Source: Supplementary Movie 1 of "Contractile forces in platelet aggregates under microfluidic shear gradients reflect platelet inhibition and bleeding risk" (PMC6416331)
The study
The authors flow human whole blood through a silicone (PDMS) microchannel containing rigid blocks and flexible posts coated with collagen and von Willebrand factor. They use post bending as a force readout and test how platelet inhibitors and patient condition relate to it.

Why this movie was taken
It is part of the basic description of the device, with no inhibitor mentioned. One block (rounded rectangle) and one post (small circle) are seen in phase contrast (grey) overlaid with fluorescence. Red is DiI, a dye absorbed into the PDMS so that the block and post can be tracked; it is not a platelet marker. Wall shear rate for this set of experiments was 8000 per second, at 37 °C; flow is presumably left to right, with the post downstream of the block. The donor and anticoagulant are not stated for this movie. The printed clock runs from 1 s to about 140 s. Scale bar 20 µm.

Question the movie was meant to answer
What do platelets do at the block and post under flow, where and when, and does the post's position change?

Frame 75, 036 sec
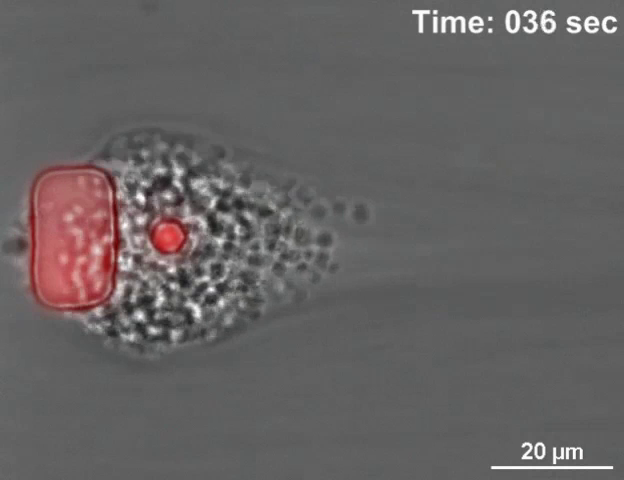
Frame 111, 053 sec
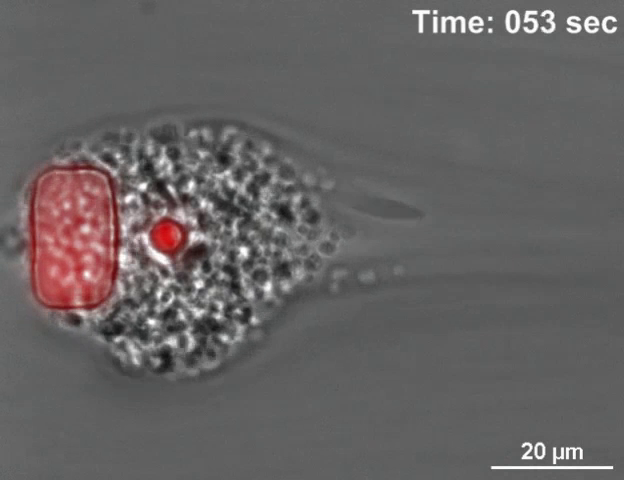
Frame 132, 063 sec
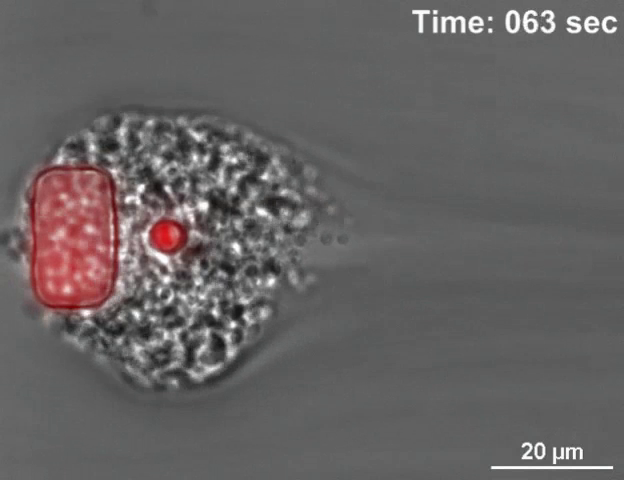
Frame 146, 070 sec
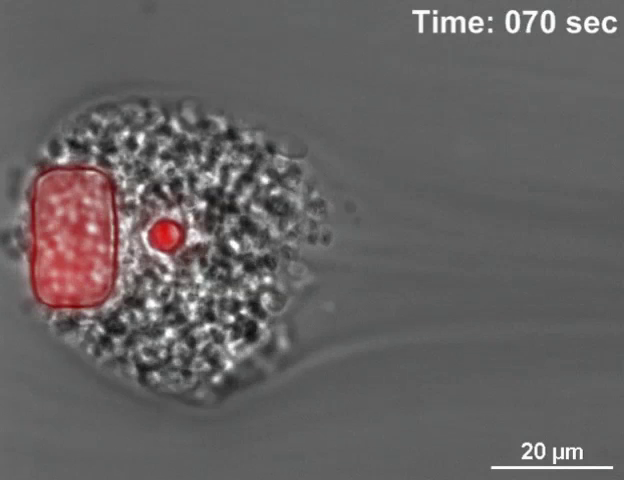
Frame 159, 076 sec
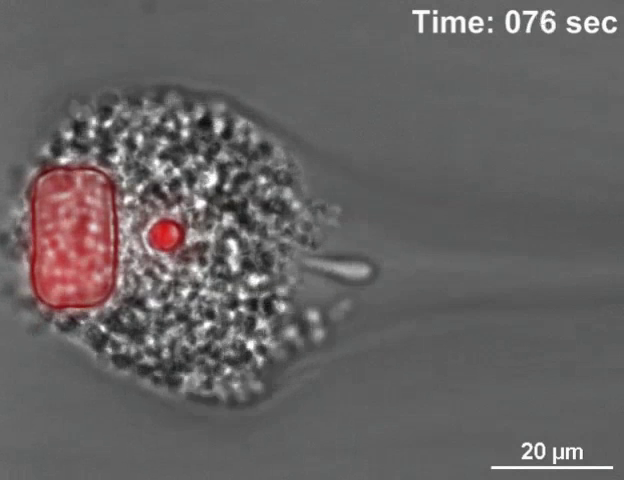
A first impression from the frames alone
Platelets are reeled upstream within seconds of capture, with travel scaling with distance, under continuing flow. The frames show platelets in the wake moving toward the post from about 24 s. One at 12 µm ends near 6 µm by 70 s and another at 21 µm ends near 10 µm. More distant cells travel farther, while tethered cells in the same region point downstream. Platelet contraction is established knowledge. Less expected are its onset while the plug is still assembling, at very high shear, and a strain that looks nearly uniform, like an actively shortening gel. Actomyosin as the motor is inference. Wake recirculation could also carry cells upstream, but it would not obviously preserve neighbour spacing.

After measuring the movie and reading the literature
Growing platelet plug pulls its tail upstream
In one filmed plug, every platelet patch that could be followed behind the post from 28 s (88 of 88) or 36 s (137 of 137) moved upstream against fast blood flow, farther patches moving more; the authors already describe this inward movement in words.

No inhibitor movie, flow tracer or tension release is available, so the cause of the tail's movement is inferred; and this is one plug, with a coarse repeat in one other.

What is seen is clear. From about 24 s, platelets behind the post glide upstream along continuous lines in kymographs. Of patches followed to 66 s and back, 88 of 88 seeded at 28 s, 137 of 137 at 36 s and 124 of 125 at 46 s moved upstream. Many seeds were lost, but counting every track that lasted 3 s the result holds, 385 of 390. Displacement is proportional to distance (r 0.97-0.98; 12 um becomes 6.7 um), the block is still, and a known shift was recovered. Movie 2 shows the same graded upstream shift in few windows.

The best reading is a connected, contracting plug. Neighbours keep their order, cells converge sideways, and roof platelets move downstream to meet them. The post starts bending at 25.4 s and ends 1.03 um towards the block, where drag gives less than 0.1 um. Blebbistatin removes post force and enlarges plugs. Against it, the supplement's stills of an integrin-blocked plug, with group force near zero, also show a long tail becoming short between 60 and 120 s. Passive rearrangement or loss of tail cells can thus look similar, and I lower contraction to about 80%. The paper's flow lines include a loop in the block-post gap, but the motion extends far beyond it.

The first reading needs narrowing. Strain is stronger in the outer half in two of three cohorts. Of 70 distinct distal tracks, 52 moved upstream within 3 s, 13 downstream and 5 neither. I had inferred that newcomers ride along with the network at once; the direct test went against this (r -0.24, 45 pairs). Nor does the movie show that each new cell contracts within seconds. Motion stops near 88 s, and then most followable patches drift downstream (63 of 95; 52 of 64) while the post stays bent; track loss and focus drift make this tentative.

The authors state that platelets translocated toward the centre as the post deflected. PMC7596481 summarises Ono et al. as finding fibrin-independent contraction under flow, fastest downstream. What remains is a quantification of a reported behaviour.

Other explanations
(1) Passive recoil or rearrangement of tethers and tail as growing plug shields them, about 14% as main cause. For: 17 of 70 tracks overshoot >0.5 um before turning; motion decays; the c7E3 stills shorten without force. Against: post pulled past its start; shortening up to ~45%, well beyond overshoot; blebbistatin plugs are larger. The movie cannot separate this from contraction in the tail. (2) Recirculation carrying cells upstream, about 4%. For: Fig. 1b draws a looping streamline in the block-post gap. Against: the motion reaches 25 um downstream of the post; loose and tethered cells there trail downstream; field is affine. No beads. (3) Drift, focus, duplicate frames or tracking bias, about 1% for the upstream motion. Against: block fixed within 0.25 px; all-track counts including losses still 385 of 390 upstream. For the late reversal, focus and track loss remain serious. (4) Exchange of cells mimicking motion, about 1%: kymograph lines are continuous and tracks return to seeds.

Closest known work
PMC6416331 (source; text and figures opened): same movie, inward translocation, post deflection, myosin-dependent force; no kinematics. PMC7596481 (opened, passages): reports that Ono et al. saw contraction under flow at 1,800 /s, independent of thrombin and fibrin, Rho-kinase dependent, fastest on the downstream side. Nearest phenomenon; differs in shear. Ono et al. not opened. PMC6499828 (opened, passages): micropillar force of clots formed under platelet flow; no cell tracks in those passages. PMC9192180 (opened, passages): contraction after flow is stopped. PMC10877441 (opened, passages): blebbistatin and contractility. Left as new: the measured distance scaling, graded strain (2 of 3 cohorts) and late reversal, in one plug.

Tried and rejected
Passenger-like new arrivals: tested and withdrawn. Strictly uniform strain: not supported in 2 of 3 cohorts, undecided in the 28 s cohort. Reeling to the end of the movie: stops near 86-88 s. Drift and duplicate frames as cause. Track loss as cause of the direction. Drag relief as cause of post bending. Movie 2 plug edge: confounded by dye brightness and slowing flow, not used.

